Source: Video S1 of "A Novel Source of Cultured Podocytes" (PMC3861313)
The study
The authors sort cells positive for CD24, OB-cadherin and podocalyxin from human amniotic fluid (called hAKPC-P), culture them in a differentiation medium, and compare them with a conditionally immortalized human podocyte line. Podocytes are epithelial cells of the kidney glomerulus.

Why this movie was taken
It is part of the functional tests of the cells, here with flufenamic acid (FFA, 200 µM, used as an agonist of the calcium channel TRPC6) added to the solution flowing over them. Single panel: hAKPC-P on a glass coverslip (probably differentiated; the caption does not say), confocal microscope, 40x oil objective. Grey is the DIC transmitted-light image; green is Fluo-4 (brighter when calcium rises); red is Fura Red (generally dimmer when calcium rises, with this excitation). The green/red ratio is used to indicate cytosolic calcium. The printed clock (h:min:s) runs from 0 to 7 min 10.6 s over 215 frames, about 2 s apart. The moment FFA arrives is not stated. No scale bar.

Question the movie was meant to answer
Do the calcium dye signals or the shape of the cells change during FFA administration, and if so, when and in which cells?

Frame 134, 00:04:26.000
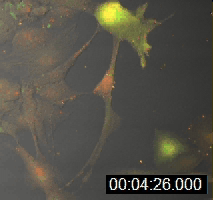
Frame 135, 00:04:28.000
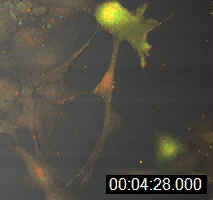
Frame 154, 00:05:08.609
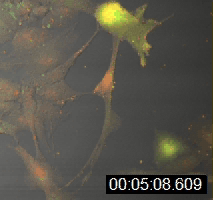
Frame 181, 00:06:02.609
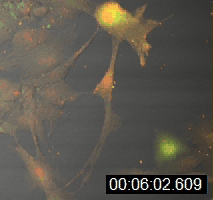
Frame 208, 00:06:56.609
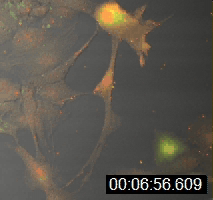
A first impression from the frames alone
The clock skips about 2.6 s close to the moment calcium turns down. Seen: frame 147 reads 4:52.000 and fits exact 2 s steps, while frame 153 reads 5:06.609 instead of the expected 5:04. Every later stamp keeps the extra 2.609 s. The interruption therefore lies between frames 147 and 153, close to the joint downturn noted at about 4:55. Inference: acquisition was probably paused or restarted near 5 min (150 frames at 2 s would fit). An operator might have changed the perfusion at the same time, which would favour FFA washout as the cause of recovery. If the downturn clearly precedes the gap, the restart cannot be its cause. The background does not mention the gap, and it is the only internal hint about experimental timing.

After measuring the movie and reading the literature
Clock gap nearly coincides with drug removal
The recording clock loses 2.6 seconds just after five minutes, within a few seconds of when the paper's own plot shows the drug ending; in the one clearly responding cell the calcium signal had probably begun to fall slightly before the jump, and it fell steeply after it.

What cannot be tested comes first. There is one movie with one gap, no file metadata and no perfusion log, so the cause of the gap and the time at which solution reached the cells stay inferred.

The recording really does lose 2.6 s. Frame 151 reads 5:00.000 and frame 152 reads 5:04.609; all 64 later frames keep the offset. The first block spans exactly 300 s, so a timed series that ended and was restarted is the simplest reading.

The restart left no mark on the responding upper cell. The field does not shift, background light does not step, and the cell's colour ratio does not jump. The same tests do detect a one-frame dimming at 4:28. Against this, two regions outside the responding cell show small colour steps at the gap, three of 36 comparisons.

Did calcium turn down before the gap? Slightly, in one of two responding structures. In the upper cell, over 278-300 s, green falls 4.5% of maximum per minute (limits 1.9-7.5) and the ratio, judged against weakly responding regions, falls 3.2% (0.8-5.7). After the gap the ratio falls about 28% per minute. In the long process the pre-gap fall is too noisy to establish, but the steep later fall is clear, about 30% per minute. An apparent earlier ratio fall, from about 244 s, should not be read as calcium: green was still rising, red was brightening, and two other cells show the same drift. Single turning points cannot be dated; fits range from 283 to 316 s. The restart is therefore an unlikely cause, but the ordering rests on one cell and about 20 s of data.

The reader's idea that the solution changed at this moment is largely answered by the paper. Figure 5F draws FFA from about 43 to about 307 s, ending about 2-7 s from the gap, and panels G-H show these cells. Linking the pause to the switch is inference. The gap is not the only timing evidence.

Washout as the cause of recovery is not established. The rise took about 55 s from bar start, while the steep fall follows bar end within seconds. Intrinsic decay, washout, or both fit. The published traces also differ from the movie: Fluo-4 peaks near 330 s rather than 284 s, and Fura Red dips where movie red rises. The plotted region or the display may differ.

PMC2937225, the nearest other paper opened, shows FFA raising calcium in human podocytes but does not bear on the gap. The gap is a true technical detail whose useful content is already plotted. Low interest.

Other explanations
1. Buffer or disk delay unrelated to the solution. For: only 2.6 s lost, nothing moves. Against: it comes after exactly 300 s, near the plotted FFA end. 0.2.
2. A settings or focus change at the gap made the downturn. For: small colour steps in 2 regions outside the responding cell. Against: no step in the responding cell, no shift, fall in green already under way in that cell (1 of 2 responding structures); Methods state fixed settings. 0.05.
3. The decline is intrinsic (desensitisation, extrusion, store depletion). For: green turns down within 278-300 s, before the plotted FFA end; the response to FFA took about 55 s from bar start (rise at 97-104 s) but the steep fall comes within seconds of bar end. Against: the pre-gap fall is weak, 1 of 2 structures, partly shared red brightening; the steep fall does follow bar end. 0.4 as the initiator; may add to washout.
4. The solution was switched earlier, near 4:28 (frame 135 dimming), arriving about 30 s later. For: real disturbance of light followed by more DIC line noise. Against: the bar is drawn to 307 s; frame 16 dips similarly; cause unknown. 0.15.
5. Display or DIC artefact for the whole decline. For: red clips in 8% of upper-soma pixels, red brightens in several cells. Against: unclipped pixels give the same, and green falls steeply in 2 of 2 responding structures but not in the others. 0.05 for the steep fall, about 0.3 for the slight pre-gap fall.

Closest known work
PMC3861313 (source; Fig. 5 and passages opened): plots FFA on and off and the transient response. Same: FFA end near 5 min followed by recovery. Differs: the clock gap is not mentioned in the passages read.
PMC2937225 (nearest other paper; opened by passages): FFA perfused on human podocytes raises calcium, partly from stores. Same: drug, cell type, dye imaging. Differs: Fura-2, immortalised podocytes; passages read say nothing on recovery after removal or acquisition gaps.
PMC5428415 (search entry only): Ang II and podocyte calcium; different agonist.
Search for acquisition gaps in calcium imaging: nothing relevant. Left as new: only the exact position of the gap and a weak pre-gap turn in one cell.

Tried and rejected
Step tests in nine regions and four signals: no coherent step, three isolated ones. Drift and stripe noise: nothing at the gap. Hinge fitting as a clock for the downturn: rejected, unstable. My first reading that the ratio falls from about 244 s as a calcium decline: withdrawn, because green still rises until about 280 s and red brightening is shared by other cells. Frame 135 as a hidden solution switch: real dip, cause unknown. Arm tip of the upper cell: it retracts from frame 1 (row 100 to 88 by 48 s, 70 by about 224 s), so shape does not mark the gap; retraction before the plotted FFA start is a separate observation.

